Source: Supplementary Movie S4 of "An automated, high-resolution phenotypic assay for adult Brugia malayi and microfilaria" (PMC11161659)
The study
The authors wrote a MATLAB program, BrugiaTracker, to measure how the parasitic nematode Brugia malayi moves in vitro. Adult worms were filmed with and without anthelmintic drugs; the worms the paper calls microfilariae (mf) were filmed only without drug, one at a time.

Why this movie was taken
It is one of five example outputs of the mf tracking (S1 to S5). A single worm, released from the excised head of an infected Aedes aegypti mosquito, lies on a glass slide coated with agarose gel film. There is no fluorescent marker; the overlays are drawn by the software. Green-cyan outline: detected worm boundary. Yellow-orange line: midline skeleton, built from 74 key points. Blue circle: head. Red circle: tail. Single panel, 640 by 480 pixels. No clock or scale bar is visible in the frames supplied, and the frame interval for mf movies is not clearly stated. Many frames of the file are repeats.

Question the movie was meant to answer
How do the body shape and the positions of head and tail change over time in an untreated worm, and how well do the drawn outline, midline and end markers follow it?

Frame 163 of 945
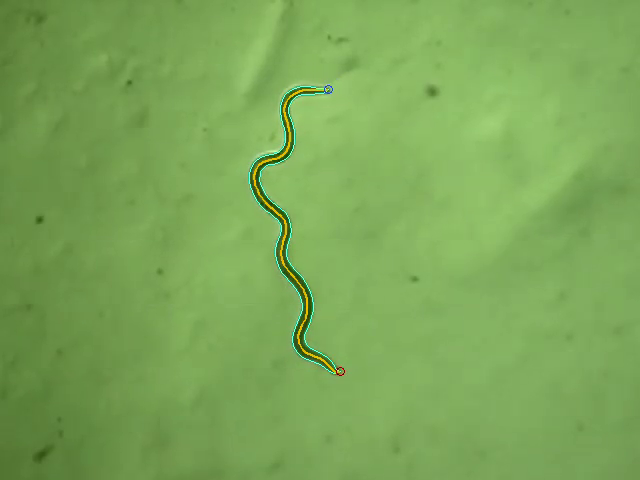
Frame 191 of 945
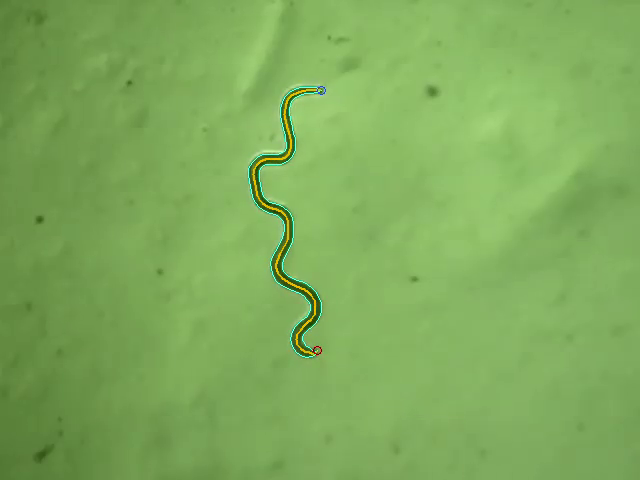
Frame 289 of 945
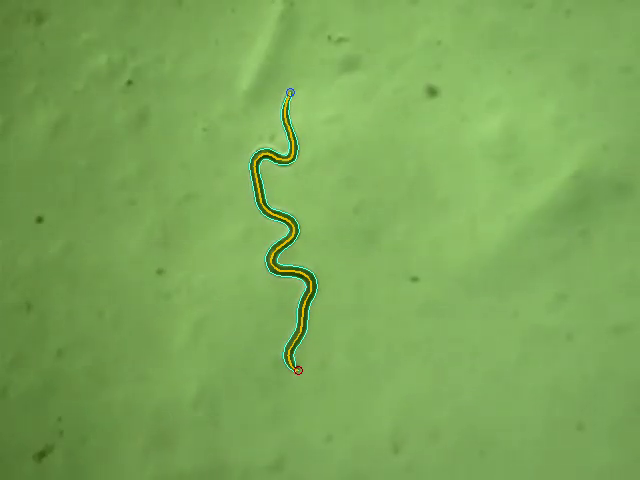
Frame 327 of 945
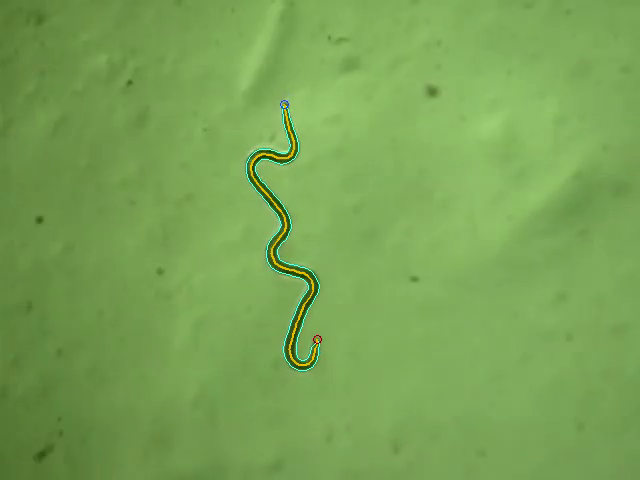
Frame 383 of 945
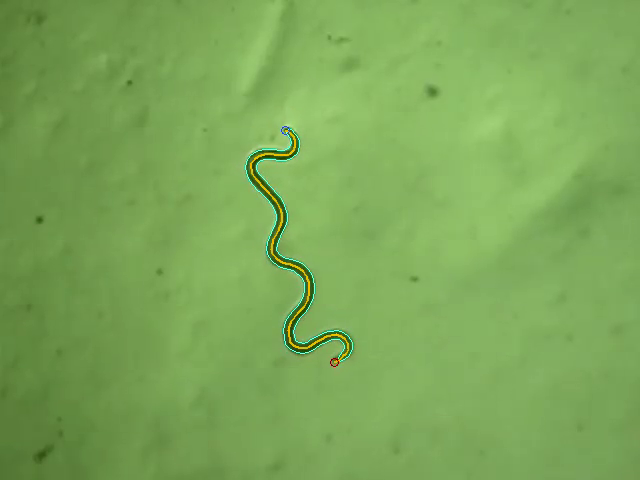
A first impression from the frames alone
Folding ratchets up: each gathering compacts the worm and the next push only partly restores its span. Seen: the head-to-tail span is greatest near 163 and falls in steps with partial recoveries. It drops by 566, recovers by 617, drops again by 673, recovers only part way by 779, and drops again by 897-943. By eye the final span is roughly 30% below the frame 163 peak, more than the one-fifth loss measured from frame 1, while the notes say midline length stays nearly the same. Inference: gathered length is being stored as deeper bends that the grip of the gel does not release. A slow gait change, fatigue or drying of the film could do the same.

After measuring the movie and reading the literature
A crawling filarial worm shortens as bends deepen
One untreated Brugia worm (1 of 1 in this clip) became about a third shorter end to end with nearly unchanged body length, and its bending rose in 7 of 8 spells when its body waves ran backwards against 4 of 9 other spells; what causes this is untested.

Two limits come first. Nothing here tests gel grip, and no longer film exists in the set to show whether the worm re-extends. And the key contrast, tested bout by bout, is not significant for bending in this worm (p 0.17).

What is seen is clear. End-to-end span fell from 290 to 195 pixels between about frame 160 and frame 943, roughly a third, while midline length changed by 4%. The background did not move and the folding is plain by eye. The worm keeps about six to eight bends, but they sharpen: summed bending rises from about 10 to 16.5 radians.

The picture of steps, each only partly undone, is half right. A drop at 287-357 was almost fully recovered by 531; only the two recoveries after that are lower. Much of each step is the leading third sweeping and hooking, over a smoother compaction of the other two thirds. Smooth growth was part of the reader's own refuting condition.

The proposed test was whether steps coincide with reversed bend travel. In part they do. For about a quarter of the time bends run backwards; in those spells bending rose by about 6 radians and span ratio fell by 0.22, against +0.8 radians and +0.10 in all other time. Bending rose in 7 of 8 reverse bouts and 4 of 9 others. But one bout gives about half the gain, the 287-357 drop and about half of the 615-681 drop fall outside reversals, and the span result weakens when bend travel is measured on other body windows (p 0.07-0.10).

Across all five worms, bending rose in 22 of 25 reverse spells and 11 of 36 others, though the bout-level contrast is significant in only one worm, and 'reverse' in three of them rests on the majority direction. Accumulation is not general: net bending was kept in two of five worms and lost in three, and no other worm rises as steadily.

My reading, for this worm only: reversals deepen bends, mainly near the leading end, and ordinary crawling does not flatten them. Slow spontaneous gait change, or a stalled front with an advancing rear, remain live.

Fig. 7D is this clip and already plots its reversals, 24% as I measure; the paper does not report compaction or link it to reversals. Fig. 7D colours as head the end the movie marks as tail. The nearest outside paper opened, PMC3391229, shows abrupt bend-amplitude changes and veering after reversal in C. elegans. What is left as new is modest.

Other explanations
These overlap; probabilities are judgement.
1. Front stalls while the rear keeps coming, independent of reversals (about 25%). For: rear tip +71 px, front tip +14 px over 450-915; smooth decline of the rear two thirds. Against: bending gain concentrated in reverse spells.
2. Spontaneous slow gait change, nothing stored (about 25%). For: near-linear bending rise (R2 0.86); S2 falls and S5 fluctuates; one clip cannot tell a trend from slow wandering. Against: timing link to reversals.
3. Fatigue or drying (about 5-10%). Drying is unlikely if the 20 s axis of Fig. 8A applies to this clip, which is not established; other worms show no equally steady rise. No direct test possible.
4. Leading-end search swings alone: account for many steps (leading third 0.35-0.89; r 0.76) but not the compaction of the other two thirds.
5. Tracking or camera artefact (<3%): length stays within 347-383 px, drift 0.2 px or less, folding plain by eye.

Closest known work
PMC11161659 (source, opened): same clip; plots skeleton overlay, reversal times, bend number. Left as new: the compaction itself and its within-worm timing relative to reversals.
PMC3391229 (nearest outside paper, opened in passages): C. elegans on agar; curvature made at the head travels back, amplitude jumps in forward and backward crawling, a reversing worm retraces and then veers, deep turns can come from larger amplitude. Same: bend depth changes abruptly, including around reversals. Left as new: bending gained in reverse spells and, in S4, kept over several of them; a filarial worm.
PMC5030097 and PMC9049526 (not opened; search abstracts): coils and omega/delta turns; mutants with deep curvature and extended backward locomotion. Their abstracts do not mention cumulative compaction.
No filarial paper on this appeared in the searches.

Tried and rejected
First midline tracing, red-marker detection contaminated by the yellow line. Strict staircase: rejected (full recovery by 531; near-linear bending rise). Pure leading-end swing: rejected for the trend (rear two thirds compact too). Camera drift: rejected. Steady compaction as a general trait: rejected (0 of 4 other worms as steady). Span as the shared signal of reversals: rejected (S5 opposite, S2 and S3 not significant). Self-contact stretches of S1 and S3 excluded because the traced path shortcuts there; this leaves S1 with about half its frames.

